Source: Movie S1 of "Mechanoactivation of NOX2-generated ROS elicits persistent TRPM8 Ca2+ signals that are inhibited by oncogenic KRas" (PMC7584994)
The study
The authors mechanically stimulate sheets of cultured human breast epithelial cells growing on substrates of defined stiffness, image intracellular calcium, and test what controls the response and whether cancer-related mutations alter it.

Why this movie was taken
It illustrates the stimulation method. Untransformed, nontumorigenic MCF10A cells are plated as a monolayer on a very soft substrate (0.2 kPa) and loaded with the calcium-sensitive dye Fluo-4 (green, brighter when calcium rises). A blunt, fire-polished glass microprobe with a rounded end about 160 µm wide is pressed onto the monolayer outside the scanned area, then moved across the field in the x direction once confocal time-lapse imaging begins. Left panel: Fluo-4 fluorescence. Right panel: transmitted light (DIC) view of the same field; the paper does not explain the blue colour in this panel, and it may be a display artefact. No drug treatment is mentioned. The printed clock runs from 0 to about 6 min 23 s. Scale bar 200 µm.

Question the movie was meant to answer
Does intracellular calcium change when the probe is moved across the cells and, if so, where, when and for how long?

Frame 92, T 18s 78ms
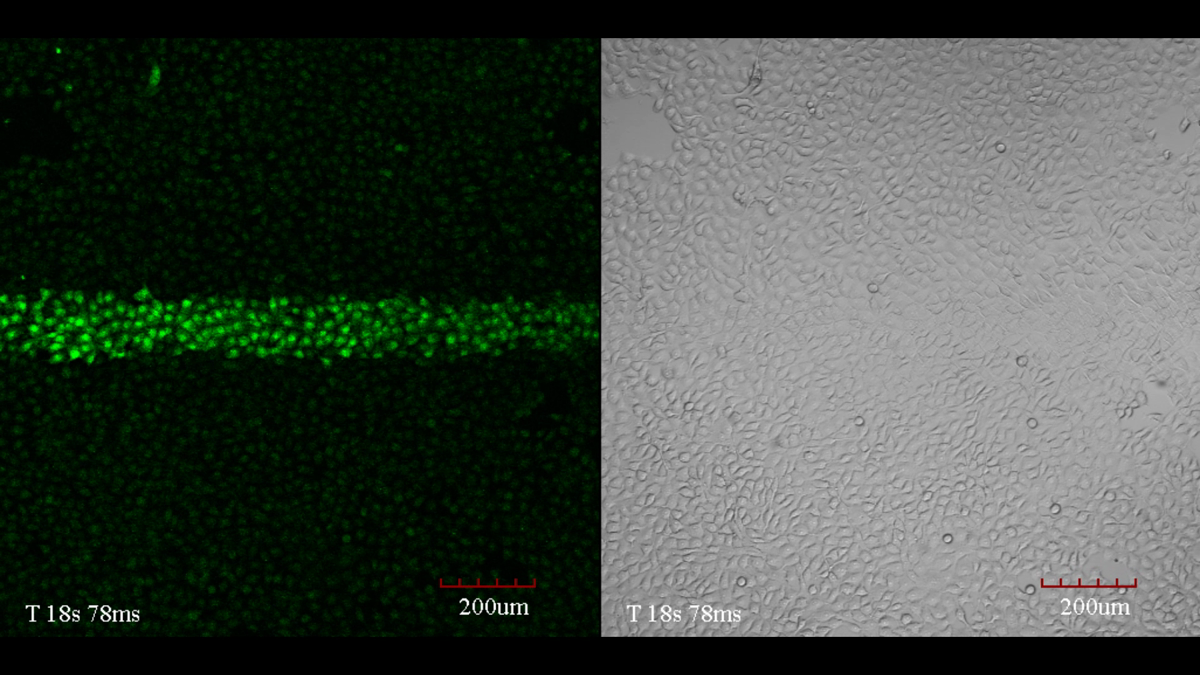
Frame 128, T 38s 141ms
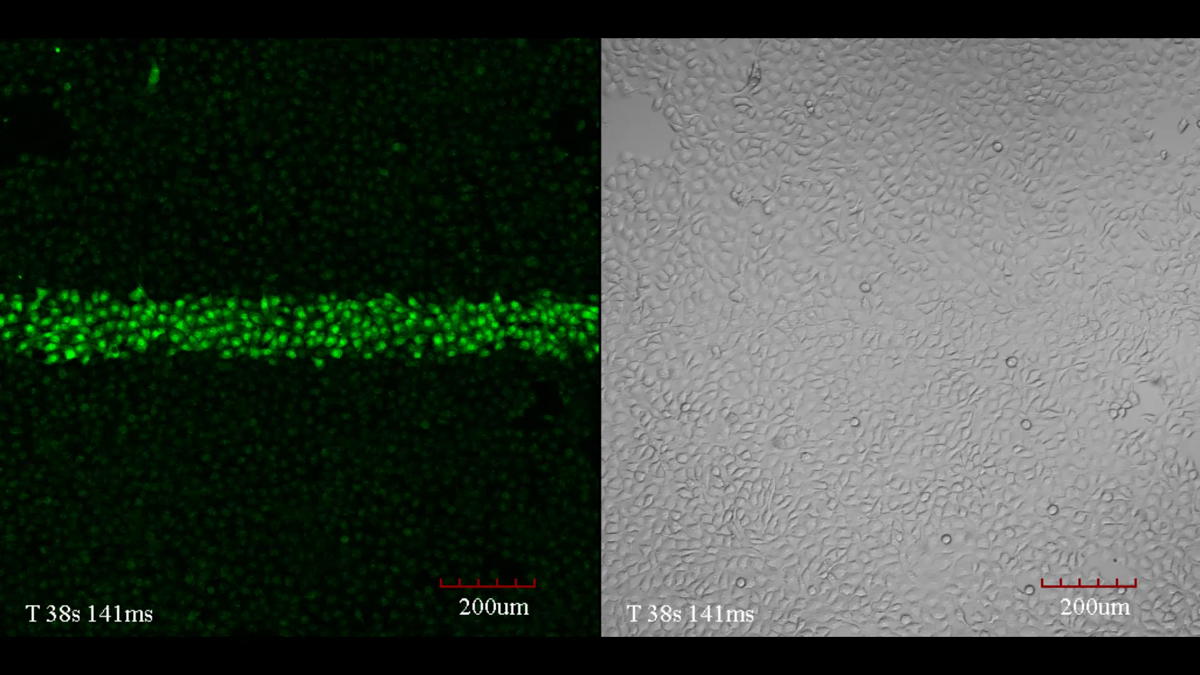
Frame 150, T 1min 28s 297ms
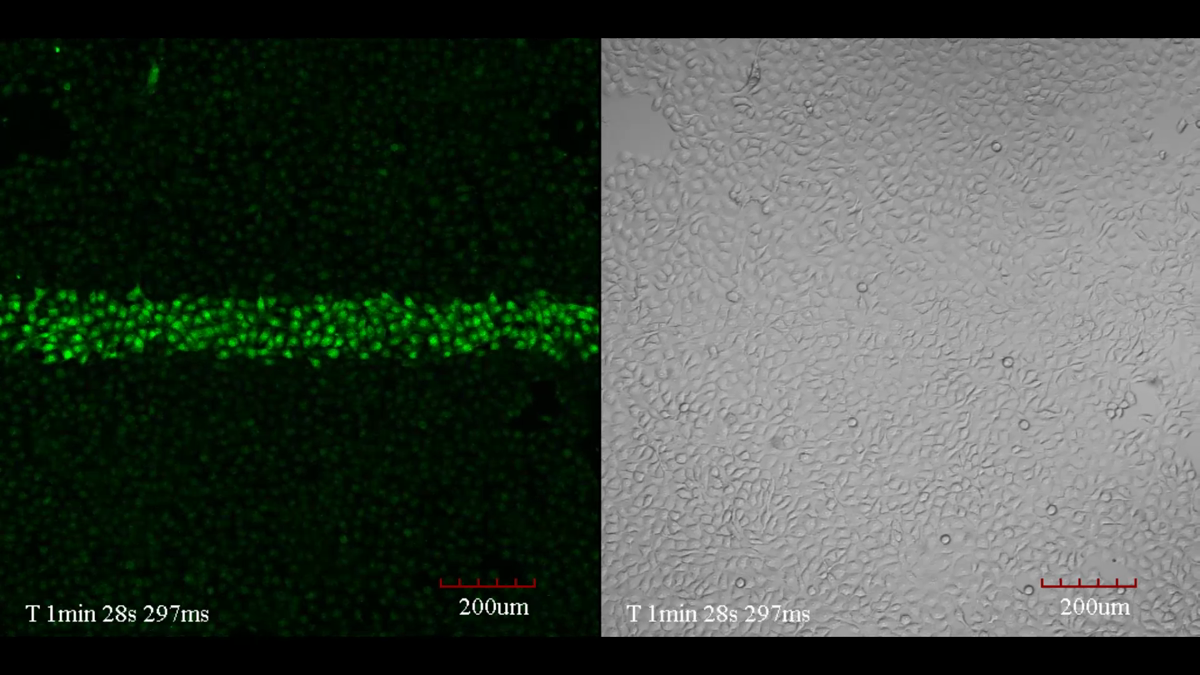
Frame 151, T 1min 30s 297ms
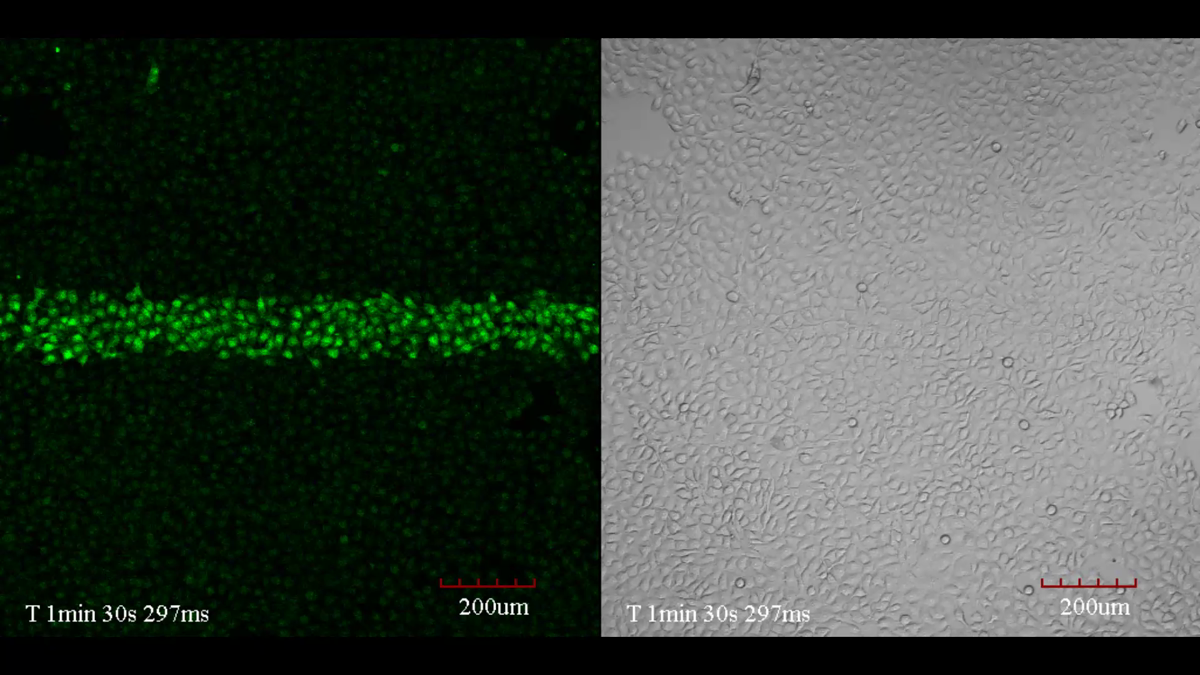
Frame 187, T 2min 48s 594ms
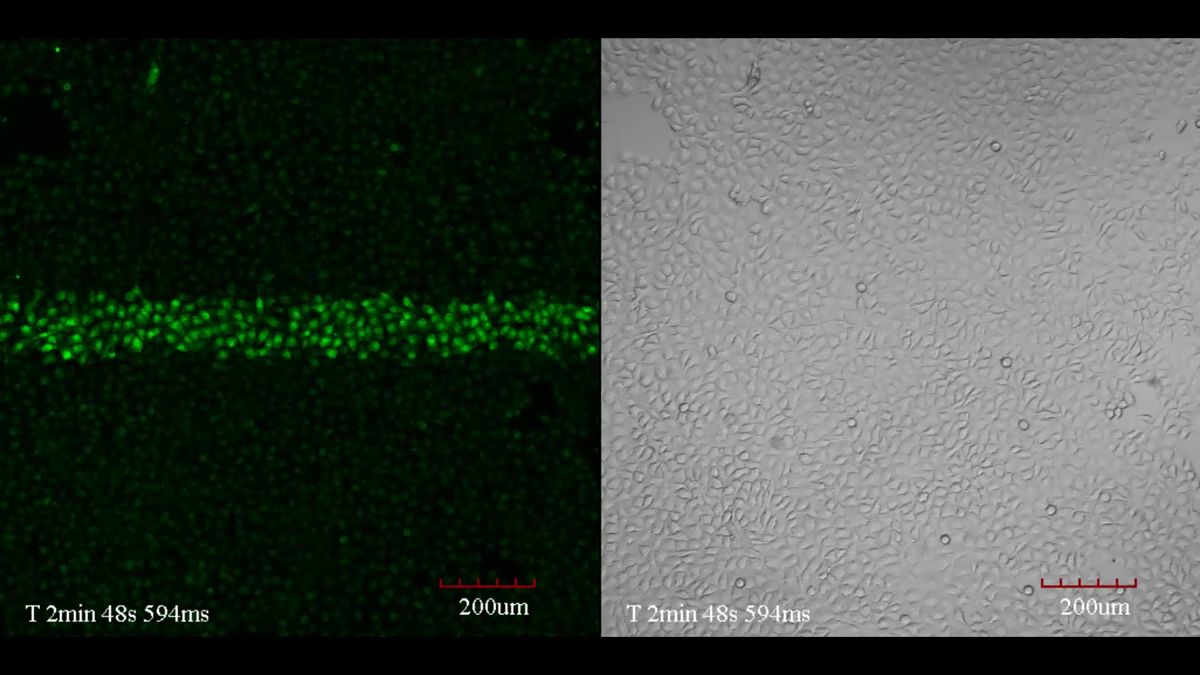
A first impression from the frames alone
A sweep lasting seconds leaves calcium high for over six minutes, long after visible strain has gone. The glass leaves the field by about 16 s and most recoil is over by about 1 min 28 s, yet centre-line cells are still well above their neighbours at 6 min 23 s. By the notes, Fluo-4 excess is then about 44% of peak. From other work, store release alone usually fades within tens of seconds to minutes, and many stretch-gated channels inactivate. Inference: the cells keep a biochemical memory of the stimulus, such as oxidant-modified or lipid-gated entry channels, store-operated entry, suppressed pumps, or mitochondria slowly giving back calcium. The movie cannot choose among these, and a slow membrane leak is not excluded.

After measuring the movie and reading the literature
Brief touch keeps calcium high for minutes
In one movie, breast epithelial cells swept by a blunt glass probe for a few seconds still held about half of their peak calcium-dye signal six minutes later, which is the source paper's own main result and is already attributed there to calcium entering through oxidant-activated channels.

First, what is untested. The movie contains no drug and no membrane dye, so it shows persistence, not its cause. In the paper, inhibitors were applied before the sweep, so they do not isolate what maintains the signal afterwards.

What is seen: a blunt probe crosses the sheet in about 16 s and the cells under it stay bright. At 6 min 23 s, 54 of 56 centre-line cells are above twice the median pre-sweep cell level, as are 124 of 143 across the track, against 3 of 299 unswept neighbours followed in the same way. The track mean keeps 50% of its peak excess; an approximately paper-like region gives dF/F 2.25 at peak and 1.07 at six minutes. It varies: 27 of 143 cells keep under a quarter, edges keep less, and the mean is still falling.

The reader's recoil timing is right: 10-17 px of displacement at 18 s becomes 1.5-2.8 px at 88 s. 'Strain has gone' is too strong. All 9 track boxes end 2-3 px (4-6 µm) further along the sweep than before it, against 0-2 px outside, and the probe stayed at its final place, out of view. Whether this loads the cells is unknown; calcium keeps falling after positions settle, so I doubt that it is the main cause (inference).

The paper makes this persistence its central finding. Its control traces show the same curve, and its 30 min record shows slow return without added propidium iodide uptake. Without external calcium the six-minute signal disappears, which argues against slow clearance or a dye artefact. TRP-type blockers, an antioxidant, a NOX2 peptide and microtubule drugs reduce it. Apyrase does not, which excludes released ATP under normal calcium.

Points against the tidy version: several inhibitors also lower the peak; calcium-free medium triggers a neighbour wave and slightly more propidium iodide uptake, and adding apyrase there removes even the track peak, so the first phase may not be purely store release. Store-operated entry is not specifically excluded.

The nearest earlier paper opened, from the same laboratory, found calcium lasting up to 50 min at MCF-7 scratch edges, dependent on external calcium.

Conclusion: the observation is correct for this field. The oxidant-channel idea, one of several the reader listed, is the paper's own mechanism and is well but not perfectly supported; 'memory' without continuing stimulus is not shown. Only the residual displacement is unreported, and its importance is unknown.

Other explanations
1. Slow membrane leak. For: needs external calcium. Against: PI at 7 and 30 min not different from no scratch on 0.2 kPa; no neighbour wave in the movie (3 of 299); channel and oxidant drugs reduce the tail. 5%; PI was not in this movie, and small resealing leaks are untested.
2. Dye artefact. For: Fluo-4 is not ratiometric. Against: tail gone without external calcium; neighbours flat. 3%.
3. Store-operated entry. For: tail needs both stores and external calcium; 2-APB cuts it. Against: oxidant, microtubule and TRPM8 drugs would have to act indirectly. Main cause 17%; no specific test.
4. Residual strain or resting probe. For: a check and Methods. Against: calcium keeps falling after position settles; the right quarter, slowest to recoil, keeps the least (46%; four regions of one field, weak). Main cause 7%; lifting the probe is untested here.
5. Slow pumps or mitochondrial return alone. Against: signal reaches baseline by about 150-200 s in calcium-free medium. 3%.
6. Released ATP acting back on swept cells. Against: apyrase with calcium leaves peak and tail unchanged. 2%.

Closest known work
PMC7584994 (opened, the source): same cells, method, time scale and explanation; no part of the calcium finding is new relative to it.
PMC5982755 (opened at passages; same laboratory, 2018): scratch-wounded MCF-7 cells keep wound-edge calcium up to 50 min, including PI-negative cells, dependent on external calcium. There calcium was removed and later restored, restoring the signal. Differs: damaging wound, cancer line, neighbour waves, no oxidant mechanism in the passages read.
PMC7432954 (not opened, abstract): stretch, microtubules and NOX2 oxidants in heart.
PMC5406458, PMC4326884 (not opened, abstracts): TRPM8 tied to oxidants in bronchial and bladder epithelium.
Left as new: only the 4-6 µm residual displacement, a property of the assay with no shown effect on calcium.

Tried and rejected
Bleaching or gain drift: hole and neighbours nearly flat. Saturation: below 0.1% of pixels. Fixed-position traces: gave 21%, rejected because cells move 10-17 px. Earlier count of 94% (134 of 143) used the regional mean as baseline, too lenient: 24 of 299 neighbours also pass it; replaced by 124 of 143 versus 3 of 299. Single exponential: poorer fit. 'Strain fully gone': displacement remains in 9 of 9 track boxes. 'Store release first, entry later' as a clean split: weakened by S8B. Released ATP: excluded by S8C. A DIC box beside the probe shadow was unreliable (aligned correlation -0.1) and ignored.

